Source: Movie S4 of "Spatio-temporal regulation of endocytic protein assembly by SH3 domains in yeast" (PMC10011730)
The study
The authors mutate or delete SH3 domains (protein-protein interaction domains) of endocytic proteins in living budding yeast, Saccharomyces cerevisiae, and use fluorescence microscopy to test what these domains do in clathrin-mediated endocytosis.

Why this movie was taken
It belongs to a set of experiments asking whether endocytic SH3 proteins depend on their own SH3 domain for their localization. Lsb3 is a coat-module protein and stands in for the paralogs Lsb3 and Lsb4. Left panel: full-length Lsb3-EGFP. Right panel: Lsb3(SH3Δ)-EGFP, lacking the SH3 domain. Both are expressed from the endogenous gene; the grey signal is EGFP, so brighter means more tagged protein. The cells are probably untreated (no drug label), and imaging is probably widefield epifluorescence; neither is stated for this movie. Whether both panels share the same contrast is not stated. The printed clock runs from 00:00 to 00:59, read as min:s, over 120 frames (about 0.5 s per frame). Scale bar 2 µm.

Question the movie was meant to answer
How do the localization, brightness and behaviour over time of Lsb3 compare with and without its SH3 domain?

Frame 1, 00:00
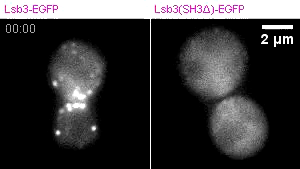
Budding yeast internalise plasma membrane at cortical patches, where clathrin and adaptors gather cargo, and a burst of Arp2/3-branched actin then bends the membrane inward against turgor. Lsb3 joins these sites as a coat-module protein. Its paralog Ysc84 (another name for Lsb4) binds actin and lipids through its N-terminal region, while its C-terminal SH3 domain binds the actin-nucleation promoter Las17 (PMC4552428); Lsb3 is probably built the same way. The experiment asks whether Lsb3 can find endocytic sites without that SH3 domain.

At the start, full-length Lsb3 is concentrated in compact patches over a weaker cytosolic pool. Most crowd both sides of the neck between mother and large bud, with a few elsewhere at the cortex. This fits a cell near cytokinesis, when yeast typically redirect actin patches and secretion to the neck (PMC4985162), though no division marker confirms the stage.

Lsb3(SH3Δ) instead fills the cytoplasm of two abutting cells, perhaps mother and daughter, with no distinct patches even at their shared border. The protein is clearly made, so the missing patches point to failed recruitment rather than absent expression. The faint dimmer areas are probably vacuoles. Relative protein levels cannot be judged if contrast differs, and one frame cannot exclude brief or weak recruitment, which the coming minute will test.

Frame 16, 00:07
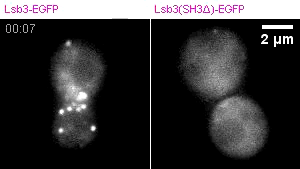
Full-length Lsb3 is turning over at endocytic sites: within seconds, several patches load, move off the membrane and lose the protein. On the bud side of the neck, a dim patch at the edge of the row brightens steadily, while one of its neighbours shifts into the cytoplasm and vanishes. On the mother side, part of the cluster disappears within about 3 s, and the remainder brightens again later. One lateral bud patch holds still, then steps inward by the end, probably as actin drives its membrane in; the opposite patch stays put.

One Lsb3 spot in the mother travels. It leaves the flank beside the neck and glides along the cell margin to the far pole, covering about 2.9 µm in 5 s (about 0.5 µm/s), then stops there and stays. It can be followed in every frame, so one moving structure fits better than patches firing in succession. In yeast, endocytic vesicles ride flowing actin cables in the bud-to-mother direction (PMC4775215), and this path fits that, though no cable is visible here.

Lsb3(SH3Δ) stays diffuse with no comparable cycle. A barely visible speck persists at the larger cell's far edge, so very weak recruitment remains possible.

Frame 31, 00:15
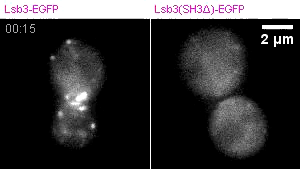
Full-length Lsb3 completes several cycles out of step, as expected if each endocytic site runs its own timetable. In the bud, the lateral patch that had stepped inward dims from about 00:10, drifts deeper and disperses, consistent with vesicle release and loss of the protein. The opposite patch stays bright until about 00:12, then weakens. Along the bud side of the neck, one patch disappears and the edge patch fades, while new weak spots and a streak form within the neck.

The mother gains a cortical patch near its far end that brightens gradually over about 5 s. The spot that had travelled to the far pole loses most of its Lsb3 by 00:10; from then a patch loads slowly at almost the same place, probably a new endocytic site rather than the same structure. A bright interior spot instead appears abruptly around 00:10 and is gone by 00:12, probably a vesicle crossing the focal plane.

Lsb3(SH3Δ) remains mostly cytosolic, but its far-edge speck brightens gradually to a peak near 00:11 and is gone by about 00:13, with fainter specks elsewhere on the larger cell's edge. This slow rise and quick loss resembles a very weak patch, hinting at residual, transient recruitment.

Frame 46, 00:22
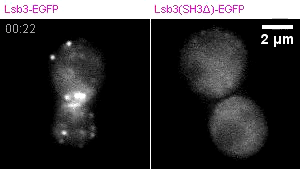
Full-length Lsb3 shows both halves of the endocytic cycle: slow loading at the membrane, then faster inward movement and loss. On the bud side of the neck, a bright patch stretches into the cytoplasm, moves about 0.5 µm in some 4 s and fades as it goes, probably an actin-driven invagination or vesicle shedding Lsb3. The edge patch of the neck row, on the bud's flank, disappears by 00:17. The remaining bright lateral bud patch fades over several seconds, leaving only weak spots nearby, and a small spot farther from the neck brightens and is lost within about 4 s.

Two sites near the mother's far pole instead brighten gradually and stay cortical, the polar one shifting only slightly inward near the end. A spot deeper in the bud outline also loads steadily, probably on cortex facing the camera. The mother-side neck cluster stays bright, perhaps because overlapping sites hide individual turnover.

Lsb3(SH3Δ) remains diffuse. Specks just above background flicker near each cell's edge for a second or two, too weak to separate residual recruitment from noise.

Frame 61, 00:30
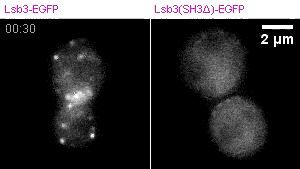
Full-length Lsb3 keeps cycling through sites at different stages, and the crowded neck now reveals its individual turnover. The merged mother-side cluster holds until about 00:25, then loses brightness and breaks into several smaller patches, with new ones joining at one end; this supports the earlier idea that overlapping sites were masking each other. On the bud side, a streak condenses into one bright patch by 00:26, then dwindles to a small spot.

In the bud, two cortical patches load gradually over about 6 s, while the formerly bright deeper spot dims, drifts slightly and is gone by 00:27. The mother's polar patch loses most of its Lsb3 from about 00:26; its neighbour stays bright and edges inward about 0.2 µm. A new spot appears abruptly inside the mother outline at 00:27, then spreads and dims, probably a vesicle or site entering focus.

Lsb3(SH3Δ) stays cytosolic, but several faint specks now rise and fall together. Sites along the larger cell's far edge and one beside the shared border gain protein over a few seconds, peak around 00:25–00:27 and weaken by 00:30. They follow the outline of a patch cycle at far lower contrast than full-length patches, so marginal recruitment without the SH3 domain looks possible.

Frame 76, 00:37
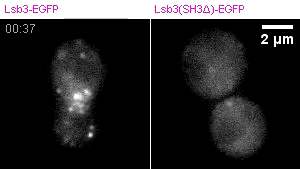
Full-length Lsb3 leaves sites that have finished and gathers at new ones, most visibly at the neck. The bud-side patch blurs and fades after about 00:32, and a row of weak patches assembles there by 00:36. This restores two bands flanking the neck, as expected if both cells direct endocytosis to the division site. On the mother side the central cluster narrows, while its edge patch loads to a peak near 00:35–00:36 and then dims. A faint cortical patch also forms just beside the neck.

The mother's bright far-side patch ends its cycle. It is already losing Lsb3 at 00:30, and from about 00:34 it blurs and disperses after a further inward shift of roughly 0.2 µm, probably as a vesicle forms and sheds coat. The spot inside the mother outline hardly moves, which favours a site on cortex facing the camera over a vesicle in transit. Two bud patches fade almost in place, but the opposite one stays bright, so residence times vary widely.

Lsb3(SH3Δ) remains mostly cytosolic, yet a discrete spot appears in the smaller cell near the shared border at 00:36 and persists to 00:37. It is the clearest so far and strengthens the case for weak SH3-independent recruitment, though a single spot cannot establish that it is an endocytic site.

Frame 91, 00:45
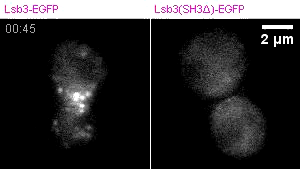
Full-length Lsb3 passes through late endocytosis at two well-resolved regions. At the mother's far pole, a patch brightens by 00:40, moves inward about 0.4 µm within roughly 2 s and is lost by 00:44. That matches slow loading followed by fast, probably actin-driven, internalisation and coat loss. In the bud, two neighbouring cortical patches end their cycles out of step: the long-lived one loses about half its Lsb3 between 00:37 and 00:40, while the other is still loading until about 00:41. Both then dim together, leaving only weak, scattered spots farther in by 00:45.

The neck keeps recruiting. On its bud side, the weak row gives way to two bright patches at one end. The mother-side edge patch blurs and disappears by 00:40, and new spots replace it by 00:42–00:45. The cortical patch beside the neck loads until about 00:40 and remains.

Lsb3(SH3Δ) loses its border spot gradually: it is no longer distinct after 00:39, with a trace until about 00:42, and only faint, fleeting edge specks follow. A spot that rises and fades over several seconds fits brief, weak recruitment, without showing that a vesicle forms there.

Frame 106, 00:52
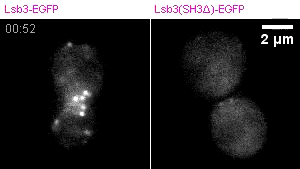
Full-length Lsb3 is reloading regions of cortex that have just finished a round of endocytosis. In the bud, a dim lateral site gains protein to a peak near 00:50, then elongates along the cell edge by 00:52, perhaps as a second site joins it. On the opposite side, the scattered spots give way to one patch by 00:47, which then dims but remains. At the mother's far pole, an older spot is lost by about 00:49, while a new cortical patch loads steadily from then.

At the neck, the mother-side cluster's brightest, merged patch shrinks to a single spot as its edge neighbour brightens. On the bud side, a short-lived arc at 00:50 resolves, leaving two bright patches. The cortical patch beside the neck dims from 00:45 as it edges inward, by about 0.2 µm in all, flickers brighter near 00:49 and is lost by 00:52, almost 20 s after it first appeared. That is an ordinary late step for an endocytic site, unless the flicker is a second site.

Lsb3(SH3Δ) remains cytosolic. Faint specks recur near the shared border, including in the smaller cell at 00:52, but none brightens like a full-length patch, so residual recruitment remains possible but unproven.

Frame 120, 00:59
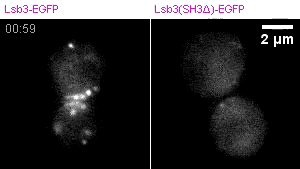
Full-length Lsb3 is still clearing from finished sites and loading new ones, so endocytosis turns over to the end of the movie. On the bud side of the neck, two bright patches draw together by 00:53 and lose nearly all their protein by 00:55, probably as their vesicles form and uncoat. A weaker row and a deeper spot replace them from 00:56. On the mother side, the edge patch strengthens while a new one appears beside it at 00:58. The mother's far-pole patch loads throughout, barely moving. In the bud, the elongated lateral patch blurs and dims, as a fresh cortical patch gathers near the opposite one.

Lsb3(SH3Δ) remains mostly cytosolic, but three faint cortical specks gain protein in place over several seconds. One in the smaller cell beside the shared border and one on the larger cell's outer flank keep brightening to about 00:59; a third, on the larger cell's flank nearer the border, peaks about 00:56 and then fades. Such slow loading makes weak residual recruitment likelier than noise. Lsb3 therefore appears to need its SH3 domain for strong enrichment at endocytic sites, probably by binding proline-rich partners such as Las17, though no partner is visible here.

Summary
Yeast endocytic sites gather coat proteins at the membrane, then use branched actin to drive it inward and release a vesicle. Full-length Lsb3 joins and leaves these sites throughout the minute, over a weaker cytosolic pool. Its patches load over several seconds, then fade, some after moving inward: a bud-side neck patch moves about 0.5 µm around 00:15–00:20, and the mother's far-pole patch moves about 0.4 µm within 2 s before loss by 00:44. Actin force and uncoating probably explain this, though neither is visible. One spot instead travels about 2.9 µm along the mother's margin, from beside the neck to the far pole, in the first 5 s. Sites run out of step, and new ones keep loading to 00:59. The neck stays richest in Lsb3 while its individual patches turn over, as when the merged mother-side cluster breaks up after 00:25. Lsb3(SH3Δ) stays spread through the cytoplasm. Only faint cortical specks rise and fade over seconds, peaking near 00:11, 00:25–00:27, 00:36–00:37 and 00:56–00:59. Cytosolic signal falls by more than half in both strains, probably by photobleaching.

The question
Lsb3 needs its SH3 domain for strong enrichment at endocytic sites. Full-length protein forms bright, cycling cortical patches in every frame shown; the truncated protein is mainly cytosolic from 00:00 to 00:59. The movie answers the localization question clearly for these cells, but does not show a complete loss: the clearest mutant specks stand about 0.5–1 times the cell's median signal above their surroundings, against about 1.6–3 times for isolated full-length patches. Patch behaviour is compared only partly: several specks load and fade over seconds, but they are too weak and few to time well. Brightness is answered only within each panel: total protein cannot be compared with unknown contrast. No second marker shows whether the specks are endocytic sites or whether such sites persist in the mutant cells, and so few cells give no measure of variability.

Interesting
First, the faint Lsb3(SH3Δ) specks could reflect weak recruitment through the actin- or lipid-binding N-terminal region, or by the paralog Lsb4. Bleaching cannot explain them all, since one peaks at 00:11. For the paralog Ysc84 (Lsb4), deleting the SH3 domain was reported to abolish localization, while actin- or lipid-binding mutants still localized (PMC4552428), which argues against a strong N-terminal route. Confidence is moderate that the specks are real and low for their cause. Two-colour TIRF with Sla1 or Abp1, with and without Lsb4, would test this.

Second, full-length Lsb3 flanks the neck in two bands that persist while their patches turn over. Both cells may be directing endocytosis to the division site, perhaps to recycle secreted membrane. The bands are clear; the stage and purpose are guesses. Imaging with Myo1 and a septum marker would test the timing.

Third, one full-length spot glides at about 0.5 µm/s from beside the neck to the mother's far pole, then stops. It may be a vesicle that kept its Lsb3 while riding an actin cable, since yeast vesicles move from daughter toward mother with cable flow (PMC4775215). Confidence is high for the movement and low to moderate for the cause. Imaging with Abp140 to mark cables, and a short latrunculin treatment, would test this.

